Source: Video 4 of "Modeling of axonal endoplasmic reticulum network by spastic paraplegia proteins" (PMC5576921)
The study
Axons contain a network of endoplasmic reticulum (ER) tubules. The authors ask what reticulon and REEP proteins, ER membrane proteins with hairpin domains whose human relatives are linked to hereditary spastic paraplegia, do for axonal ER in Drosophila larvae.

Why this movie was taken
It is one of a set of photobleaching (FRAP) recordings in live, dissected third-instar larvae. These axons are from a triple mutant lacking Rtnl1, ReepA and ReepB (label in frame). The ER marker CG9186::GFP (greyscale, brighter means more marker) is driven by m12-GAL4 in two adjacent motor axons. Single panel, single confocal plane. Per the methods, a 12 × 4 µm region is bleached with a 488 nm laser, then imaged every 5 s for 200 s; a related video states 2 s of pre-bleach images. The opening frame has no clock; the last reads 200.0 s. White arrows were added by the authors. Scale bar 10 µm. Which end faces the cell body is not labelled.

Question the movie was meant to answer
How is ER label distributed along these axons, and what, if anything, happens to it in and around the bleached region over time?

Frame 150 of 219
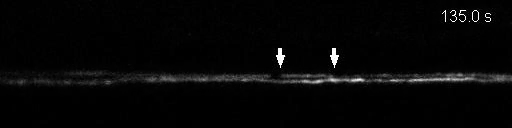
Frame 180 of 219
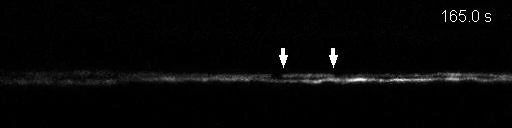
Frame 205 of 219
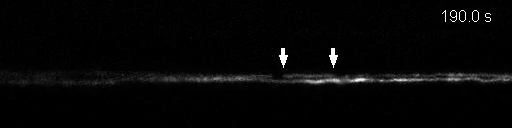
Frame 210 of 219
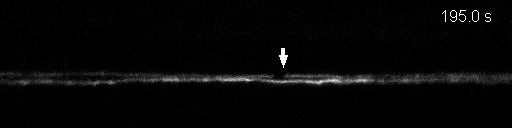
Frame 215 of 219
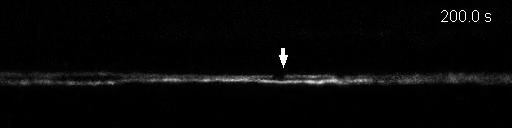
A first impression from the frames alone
A previously continuous ER strand breaks during the recording, its tip-side edge recoils, and the gap stays open. Seen: the strand is continuous at 110 s and interrupted by 120-125 s. The edge on the tip side shifts roughly 1 µm toward the tip by about 150 s, while the opposite edge stays put. The gap remains at 200 s even after refocusing makes this part of the axon sharper, so focus alone is a poor explanation. Inference: a sparse strand under tension snapped or was severed, so gaps in these mutant axons can form within seconds rather than only reflecting failed development. Rtnl1 cannot be the cutter here because it is absent. Thinning below detection or light damage remain possible.

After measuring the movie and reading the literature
New gap opens in a mutant axon's ER
In one mutant fly axon, the internal membrane network's label disappears from a stretch of 1 to 2 micrometres within about 15 seconds and stays missing, an event the authors already describe and plot; the proposed snap and recoil are not shown.

No test here can show that the ER physically broke: diffusion across the new gap was not measured, and there is one membrane marker, one focal plane and one event. What can be shown is narrower.

In one of the two axons in Video 4, ER label disappears from a short unbleached stretch. Its intensity relative to the flanks is 0.74 at 110 s, 0.36 at 120 s and 0.13 at 125 s, and stays low; a strip away from the neighbouring axon gives the same time course. At 195 s the focal plane shifts and both flanks brighten, yet the notch stays dark. The authors' own kymograph shows the same event.

The first reader's recoil is not established. After 125 s the tip-side edge moves about 2.5 px, within the 1.8-3.5 px drift of nearby texture. The opposite edge did not drift, and one 5 s step is larger, so some recoil is not excluded. Tension has mixed support. During the tip's fastest run (2.1 um at 85-105 s), the segment behind it loses about 10% of its density relative to distal ER while ER on the other side of the site does not. That favours stretching. But the site itself barely thins, and density does not recover once the gap opens. The site was not unusually thin beforehand.

The source paper already reports and plots the event, the one changing gap among eight, as movement of a 5 um length of ER that simultaneously opens a gap behind it. Two measurements qualify this. No gap appears during 4.2 um of advance; it opens 10-20 s after the last run. Texture behind the tip shifts only about 1 px while the tip moves 26. Weak texture matches and bleed-through mean that sliding of one tubule among others remains possible, and the close timing still suggests that advance and gap are coupled.

No comparable new gap occurs in Videos 1-3 (0 of 3; one wild type), using a detector that finds this one. Static ER gaps are documented in fixed mutant axons and by EM, where some wild-type axons have them too.

The nearest outside paper opened is PMC6876568, where Rtnl1 cuts elongating ER tubules. Rtnl1 is absent here, so it is not the cutter; what separated the label, including light damage, is untested. The remaining novelty is a timing correction to one published event, and I score it low.

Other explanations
1. The paper's reading, a 5 um length moving anterogradely and simultaneously opening the gap. About 35% as a contributor. FOR: fast tip advance ends only 10-20 s before the gap, with density loss behind the tip; moving ER stretches occur in both genotypes (Fig. 5E). AGAINST strict simultaneity: no gap during 4.2 um of advance. AGAINST rigid translation: interior texture moves about 1 px from 5 to 110 s against 26 px at the tip; the method recovers an imposed 9 px shift. CAVEATS: match scores are only 0.5-0.8, and texture correlates with the lower axon at up to 0.73, so bleed-through could hide one tubule sliding among static ones.

2. Thin tubule below detection. About 30%, overlaps the main reading. FOR: residual signal; few tubules per axon in this genotype (about one, Fig. 7E).

3. Light damage. About 15%, not excluded. FOR: fading of the left field (23.5 to 15.4 by 190 s; focus contributes). AGAINST: outside the bleach box, no strict gap in Videos 1-3.

4. Strand leaving the focal plane. About 10%. FOR: focus clearly drifts. AGAINST: sharp notch between bright flanks, surviving the 195 s shift.

5. Organelle excluding ER. About 5%. AGAINST: persists 75 s nearly in place.

6. Compression or splice artefact. Below 2%. AGAINST: present in the figure kymograph.

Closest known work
PMC5576921 (source, opened): the same event, described and plotted. What is left is only timing (gap after, not during, tip advance) and the interior texture measurement.

PMC6876568 (opened in passages): nearest outside paper. Scission of ER branches in live Rtnl1-expressing COS-7 cells and fission of elongating Rtnl1 nanotubes. Same: separation linked to elongation. Differs: driven by Rtnl1, absent here.

PMC2668765 (opened in passages): rapid reversible neuronal ER fission after NMDA, with spontaneous fission mentioned as unpublished. Differs: stimulated, dendrites, many fragments.

PMC10072275 (opened in passages): occasional apparent ER gaps at Type Is terminals in wild type and Rtnl1 mutants. Differs: no gap formation seen in those passages.

PMC6362286 (not opened; abstract): ER retraction from dendrite branches in atlastin mutants.

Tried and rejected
- CORRECTED: my first draft said the segment did not thin before the gap. A windowed test shows a drop of about 10% relative to distal ER during the last tip run, which favours stretching.
- DROPPED: my first draft claimed a pre-existing thin site. The site is not dim in the outer strip (ratio about 1 or above), and its value of 0.81 ranks at the 15th percentile along the axon, so it is unremarkable. Bleed-through from the lower axon probably brightens the flanks.
- Recoil: mostly shared drift, and no density recovery.
- Rigid translation: about 1 px against 26 px, limited by bleed-through.
- Focus: 195 s shift.
- Repeats in Videos 1-3: none. First Video 3 kymographs were spoiled by arrow graphics and redone.
- Closure of the old gap: label beyond the tip stays low (20-23) to 180 s, but next to bleached ER, so inconclusive.

